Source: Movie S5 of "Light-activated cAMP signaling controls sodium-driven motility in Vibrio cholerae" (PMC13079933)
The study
The authors film swimming cells of V. cholerae O1 strain AJ10, isolated from a river estuary in Okinawa, Japan, under different visible light conditions, and test whether and how light affects their motility.

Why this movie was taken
It belongs to a bright/dim boundary assay. A translucent cover in the illumination path makes a step-like light field, with adjacent bright and dim regions in one field of view. Labels mark the bright side (left) and the dim side (right). Single-panel dark-field view, with no fluorescent marker: cells appear as bright spots by scattered light, so image brightness also depends on local illumination. Cells are presumably wild-type AJ10; the caption does not say. Light levels given for these assays are about 100 to 200 µmol m−2 s−1, with dim controls below 10. The paper's motility videos were recorded at 60 frames per second for 10 to 20 s; the real time span of this file is not stated. No scale bar or clock is visible in the frames supplied.

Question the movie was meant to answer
Does swimming differ between the bright and dim regions, and does movement along the light gradient have any preferred direction?

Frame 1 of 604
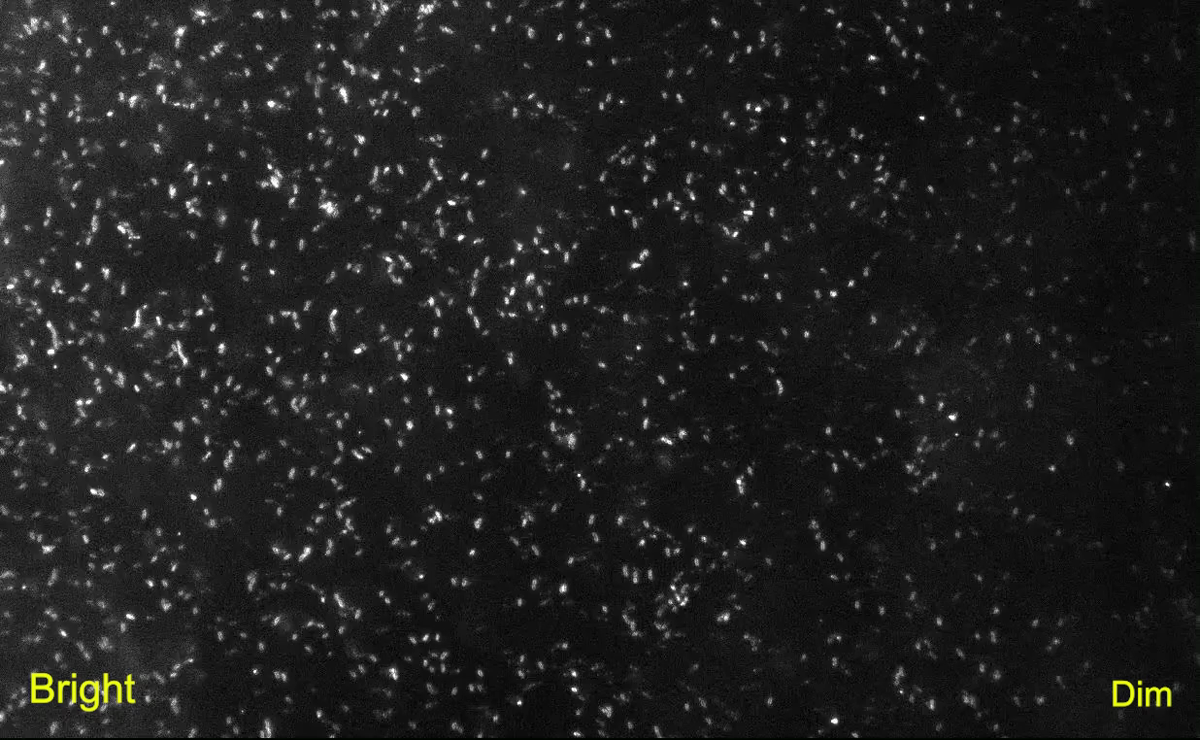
These are free-living *V. cholerae* cells, short curved rods that each normally swim with a single sheathed polar flagellum. In other work, a rotary motor powered by sodium ions flowing into the cell turns this flagellum. Reversals let the cell back up, and a flick on resuming forward swimming reorients it. Chemoreceptors bias how often the motor switches through phosphorylated CheY, so a population can drift along a gradient without any cell steering directly. Light could act on this machinery through a photoreceptor, or indirectly through cell energetics or photochemical stress; this movie alone cannot separate these routes. The step in light asks two things: whether cells swim differently on each side, and whether they cross the boundary preferentially in one direction.

At the start, hundreds of cells occupy both regions, mostly as separate short rods. A few longer or paired bodies on the bright side may be dividing cells, touching neighbours or motion-smeared swimmers, and blurred cells lie above or below focus. Orientations look mixed, with no obvious alignment along the gradient. Cells appear sparser toward the dim side, but weaker scattering there hides some, so this is not evidence of accumulation in light. One still cannot show who is swimming.

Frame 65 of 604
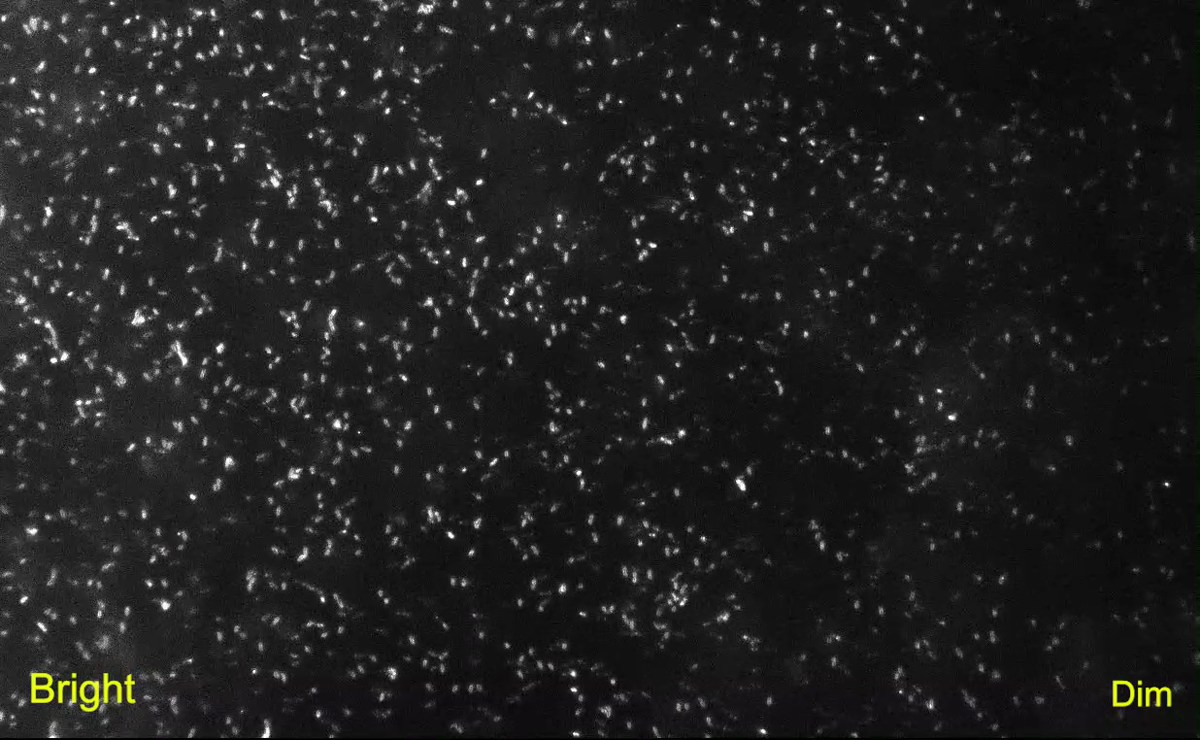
The population divides into cells that hold their place and cells that swim, and the swimmers are strongly concentrated on the bright side. Followed continuously against the fixed cells, roughly 105 cells swim in the brighter half of the field at any moment and about 16 in the dimmer half, although held cells are almost as numerous there. The held rods show up on both sides, and swimmers dimmed to the same degree would still be detectable, so weak scattering does not explain the shortage. More motility in light is one reading; a local difference in depth or history is another.

The swimmers trace smooth, often curved runs of many body lengths in all directions: of 209 followed paths, 110 end nearer the dim side and 99 nearer the bright side. Such scattered headings mean the cells propel themselves rather than ride a current. In other work, *V. cholerae* uses MSHA pili and its flagellum for near-surface swimming and attachment (PMC4624765), so the fixed rods are probably held at the glass, though loss of motor drive could also leave cells still. Several long bodies on the bright side keep their place and shape, so they are elongated, dividing or touching cells rather than swimmers blurred by motion.

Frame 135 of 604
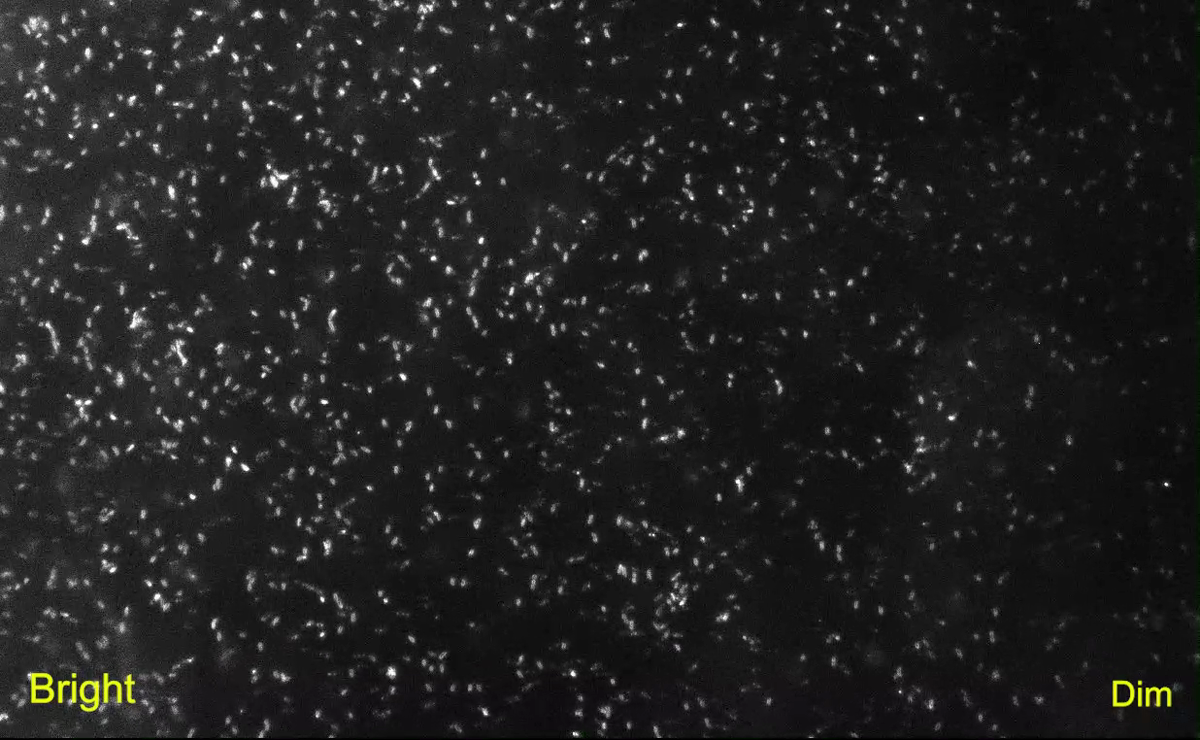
The population stays in a steady state: surface-held cells keep their places while self-propelled cells swim among them, about 120 at a time in the brighter half and about 20 in the dimmer half. The excess is not a sharp step; swimmers thin out gradually from the bright edge toward the dim one. The few dim-side swimmers nevertheless make long, smooth runs, some with hairpin turns, so dim light has not switched motility off in every cell.

The paths point every way, with 118 of 224 ending nearer the dim side, so neither a current nor a shared response to the gradient is carrying cells. If the file keeps the 60 frames per second recording rate, swimmers cover roughly 15 body lengths per second, and this interval of just over a second is long enough for one to cross a sizeable part of the field but far too short for growth or division to add rods. In other work *V. cholerae* runs, reverses and flicks by about 90 degrees (PMC8478464); the hairpins here could be reversals or curling near the glass. Held cells come and go in near balance on both sides, and the long bodies and a ring-like group of rods stay put.

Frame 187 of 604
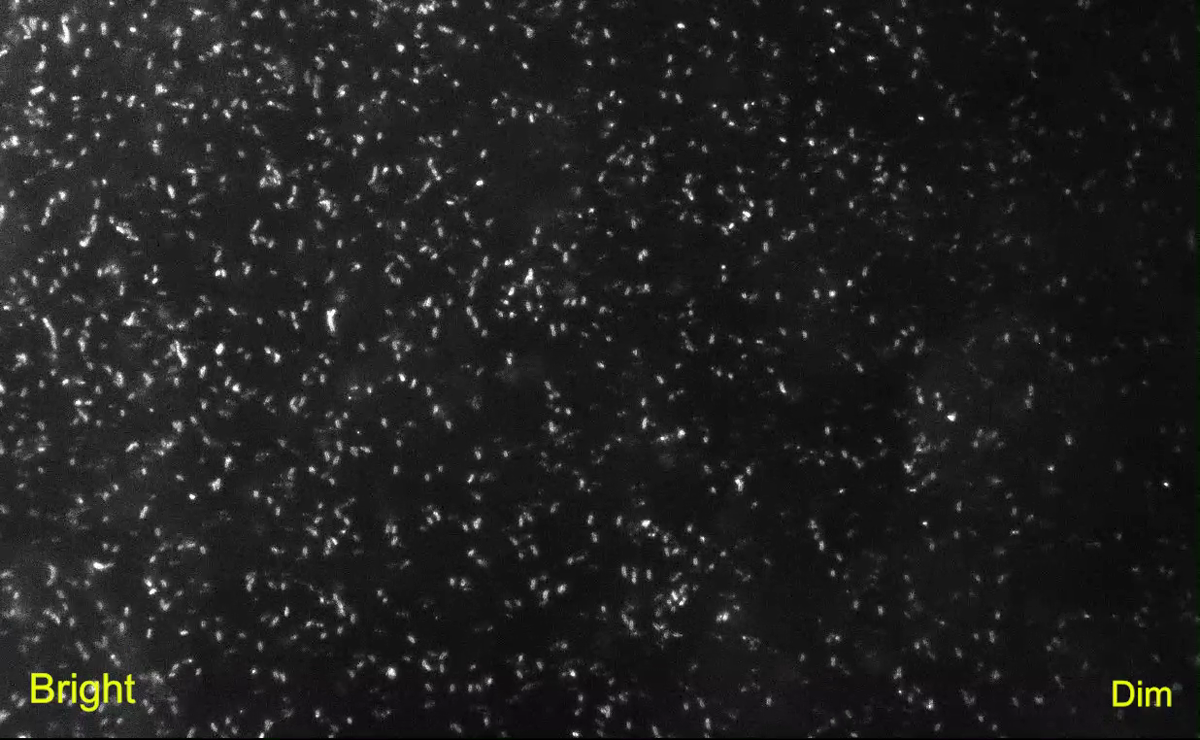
The held cells stay fixed by the body rather than pivoting. On the bright side, the long bodies, the forked group and the ring-like group keep both place and angle, whereas cells tethered only by a turning flagellum would be expected to spin or swing. Adhesion along the cell body, probably through pili, fits better, though stalled motors could look similar. In other work MSHA pili lie along the whole cell and can stick at any point on their length (PMC8282333).

Swimmers still pass among them. At the end one swimmer comes down onto one of the long bodies, makes a brief Y with it and then lies along it, so the body looks brighter and thicker by contact, not growth.

The difference between the two sides persists, with about 124 swimmers in the brighter half and about 21 in the dimmer half at any moment. Because the held rods remain clearly resolved in the dim half, this is a real shortage of moving cells near the focal plane and not merely hidden ones. Paths are undirected: 92 of 190 end nearer the dim side.

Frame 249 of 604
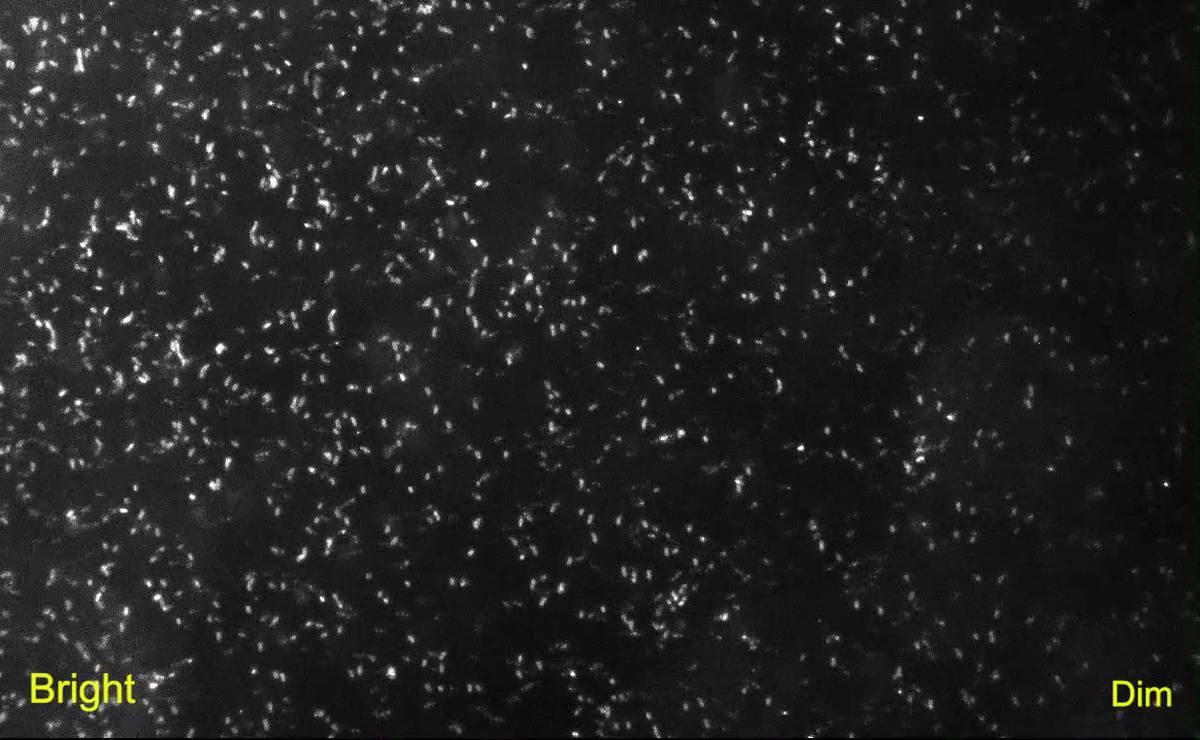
Swimming cells keep passing over a stable, surface-held population. The swimmer lying along the thickened long body slides down its length, sticks out beyond the far end so that the body looks longer still, then swims away, leaving the original slim outline. The whole pass takes about a third of a second if the file runs at 60 frames per second. Held cells therefore act as obstacles or rails that a swimmer follows briefly without being captured, and the contact does not dislodge them. Late in the interval, other rods crowd a different held group on the bright side without shifting the forked group or its long neighbours.

Toward the dim side a few cells swim, turn and leave focus, so the cells there are not all inactive, but they remain far fewer: about 21 swimming in the dimmer half against about 120 in the brighter half. Those that swim do so at nearly the same pace on both sides. Paths share no heading, with 119 of 214 ending nearer the dim side, so no net transfer along the gradient is evident.

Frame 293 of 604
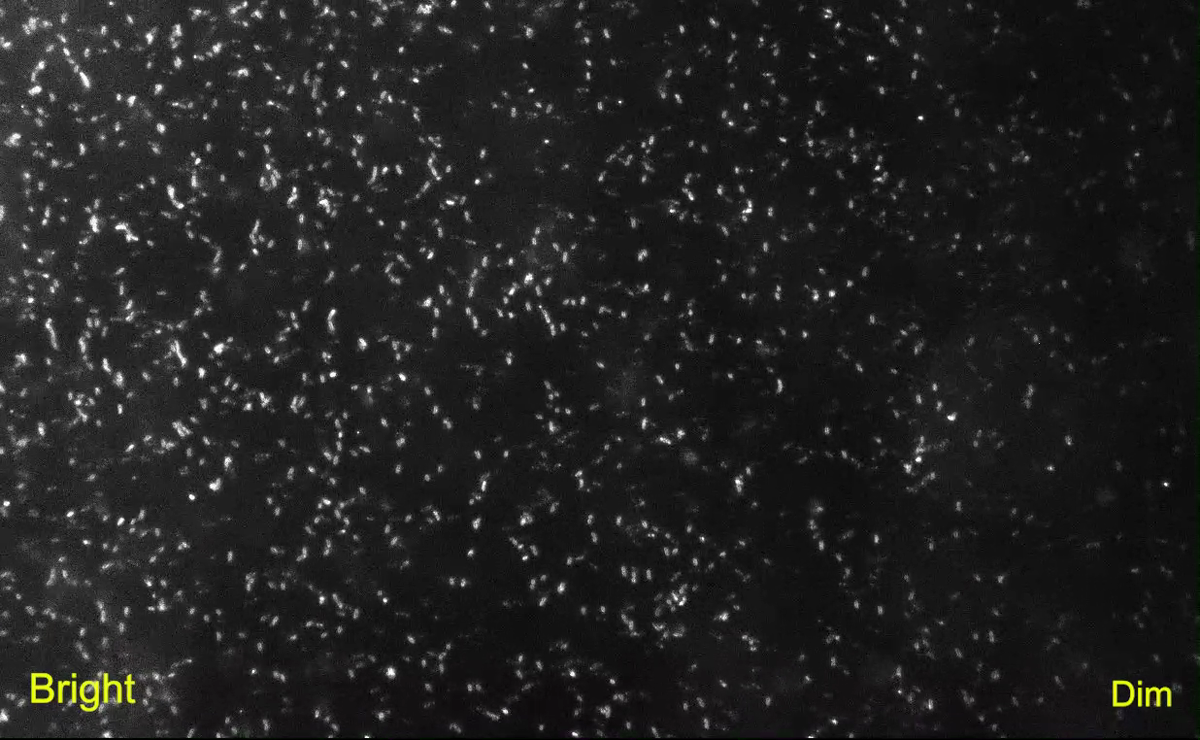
Swimmers are still meeting surface-held ones, and these meetings resolve quickly. On the bright side, several rods gather around one spot partway through the interval, splaying in different directions; then a compact bright cell moves up to the lower end of a held rod and rests against it, so by the end the two make a single curved outline. It forms within about a tenth of a second at 60 frames per second, so it is contact and not growth. Beside the forked group, a compact held cell becomes much larger and then shrinks back as another body lies against it. The forked group and the long bodies keep their places and angles.

Across the field the imbalance holds, with about 124 cells swimming in the brighter half and about 20 in the dimmer half. Many bright-side paths bend into arcs and some close into loops, as expected of cells circling close to the glass. Dim-side swimmers also curve, turn and pass out of focus. Of 140 followed paths, 65 end nearer the dim side, so swimmers are moving both ways along the gradient without a visible preference.

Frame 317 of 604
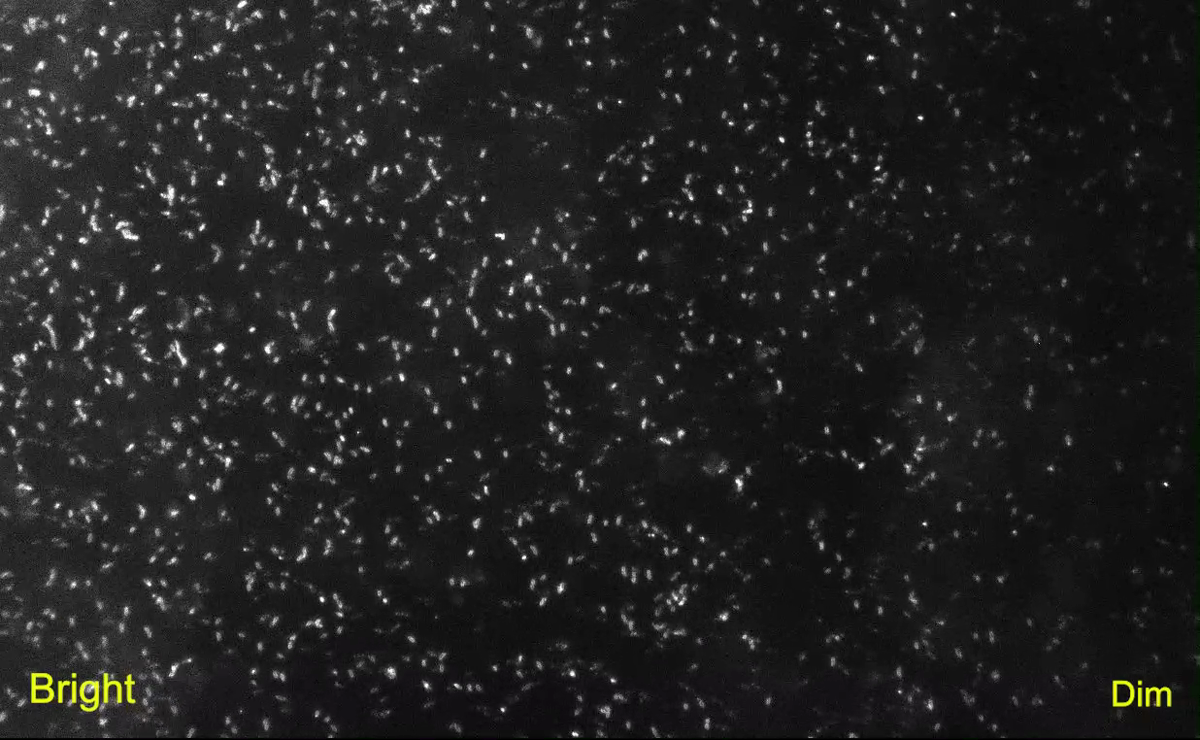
Swimmers keep making short-lived contacts on the bright side, and the curved outline left open in the last note is one of them. The held rod stays where it was while the compact cell at its end is gone within a few frames; other swimmers then touch the same rod, thickening it and leaving again. This was two cells meeting, not one elongated or flexing cell.

The compact cell beside the forked group is visited in the same way: a small swimmer comes down onto it, the two blend into a larger, lobed outline, and the held body then looks compact again. Its changes in size are therefore at least partly visitors. The long bodies, forked group and ring-like group remain firmly held.

About 131 cells swim in the brighter half at any moment and about 18 in the dimmer half, where most visible cells stay put. The interval is only 0.4 seconds at 60 frames per second, and the 80 paths followed through it show no shared heading.

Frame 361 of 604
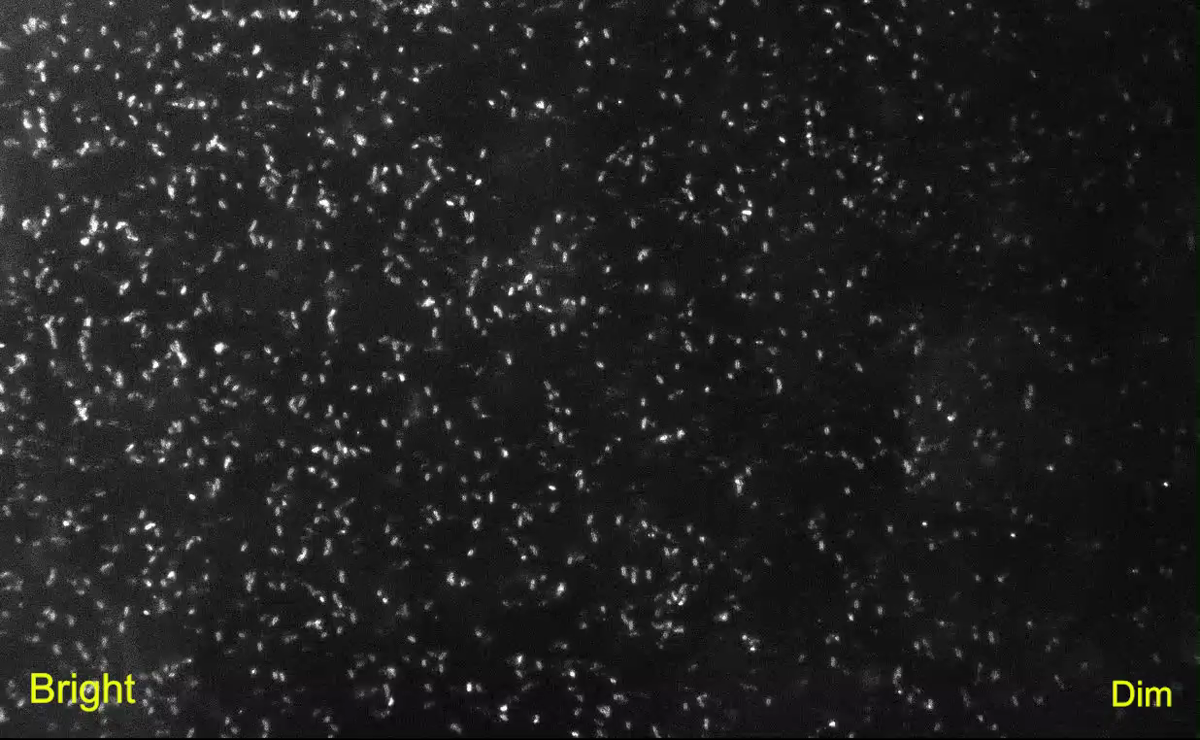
Most surface-held cells keep their grip while swimmers continue to pass, and exchange at the surface stays balanced. On the bright side about as many cells take up a held position as leave one, so there is no build-up. An apparent newcomer need not be a fresh landing: at least two bright-side cells that had been held earlier fade early in the interval and are bright again at the same spots by its end, as expected if a held cell tilts or lifts out of focus and comes back.

The compact cell beside the forked group shows a visitor directly. A swimmer approaches from the side away from the fork, overlaps it for a few frames so that the pair looks long, then emerges and swims off. A neighbouring arched group is thickened and loosened by similar passing rods while its own members stay. The forked group and long bodies keep their places and angles.

About 136 cells swim in the brighter half and about 18 in the dimmer half. Of 151 paths, 67 end nearer the dim side, so no preference along the gradient is evident.

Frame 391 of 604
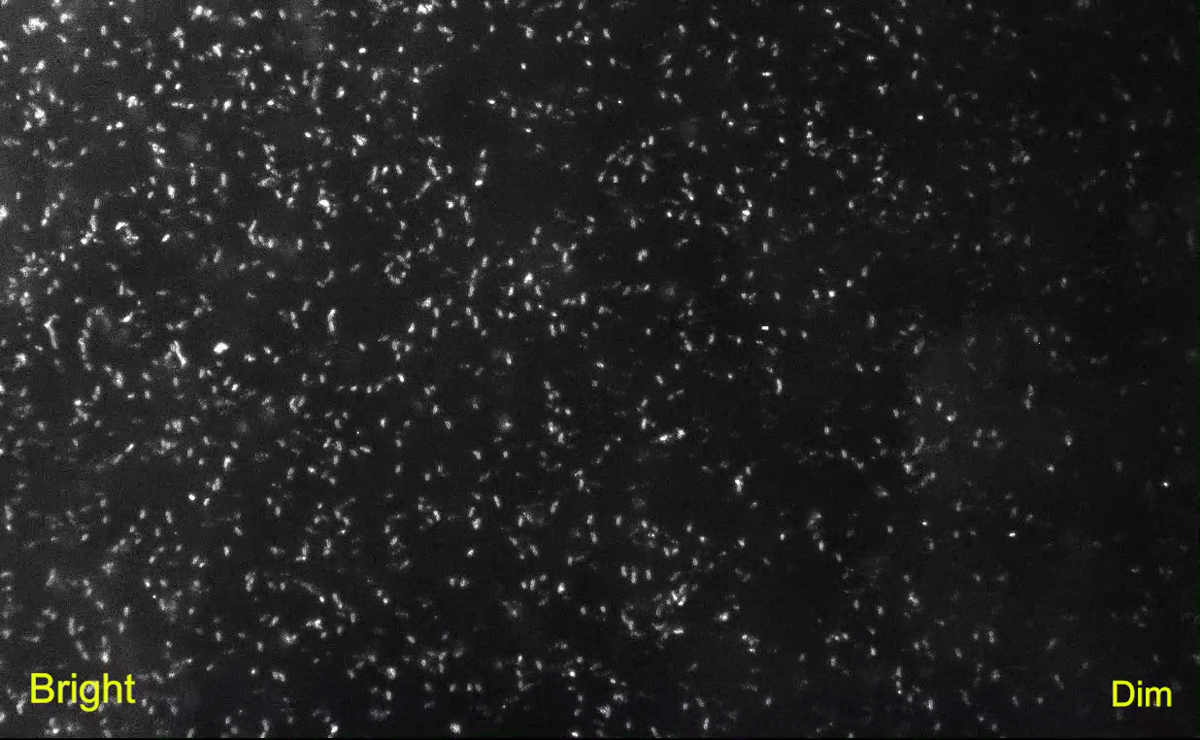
Swimmers continue to pass through the held population, and their encounters remain brief. Rods crowd beside held groups on the bright side and are gone within about a tenth of a second at 60 frames per second. These cells swim in all directions, with 51 of 109 paths ending nearer the dim side, so they are propelling themselves rather than drifting with a flow.

Next to the forked group, a compact cell holds its place but repeatedly changes outline, from rounded to elongated and back, while blurred or sharp swimmers pass close by. Visitors overlapping it explain some of this; a cell anchored at one point and rocking under its flagellum may explain the rest. Body-length adhesion therefore need not apply to every held cell.

On the bright side a short row of rods lies roughly along the light gradient. Its core cells have held the same places since the start, so it is not a file of swimmers heading along the light; passing swimmers only lengthen it.

Swimming stays uneven, with about 140 swimmers at any moment in the brighter half and about 18 in the dimmer half.

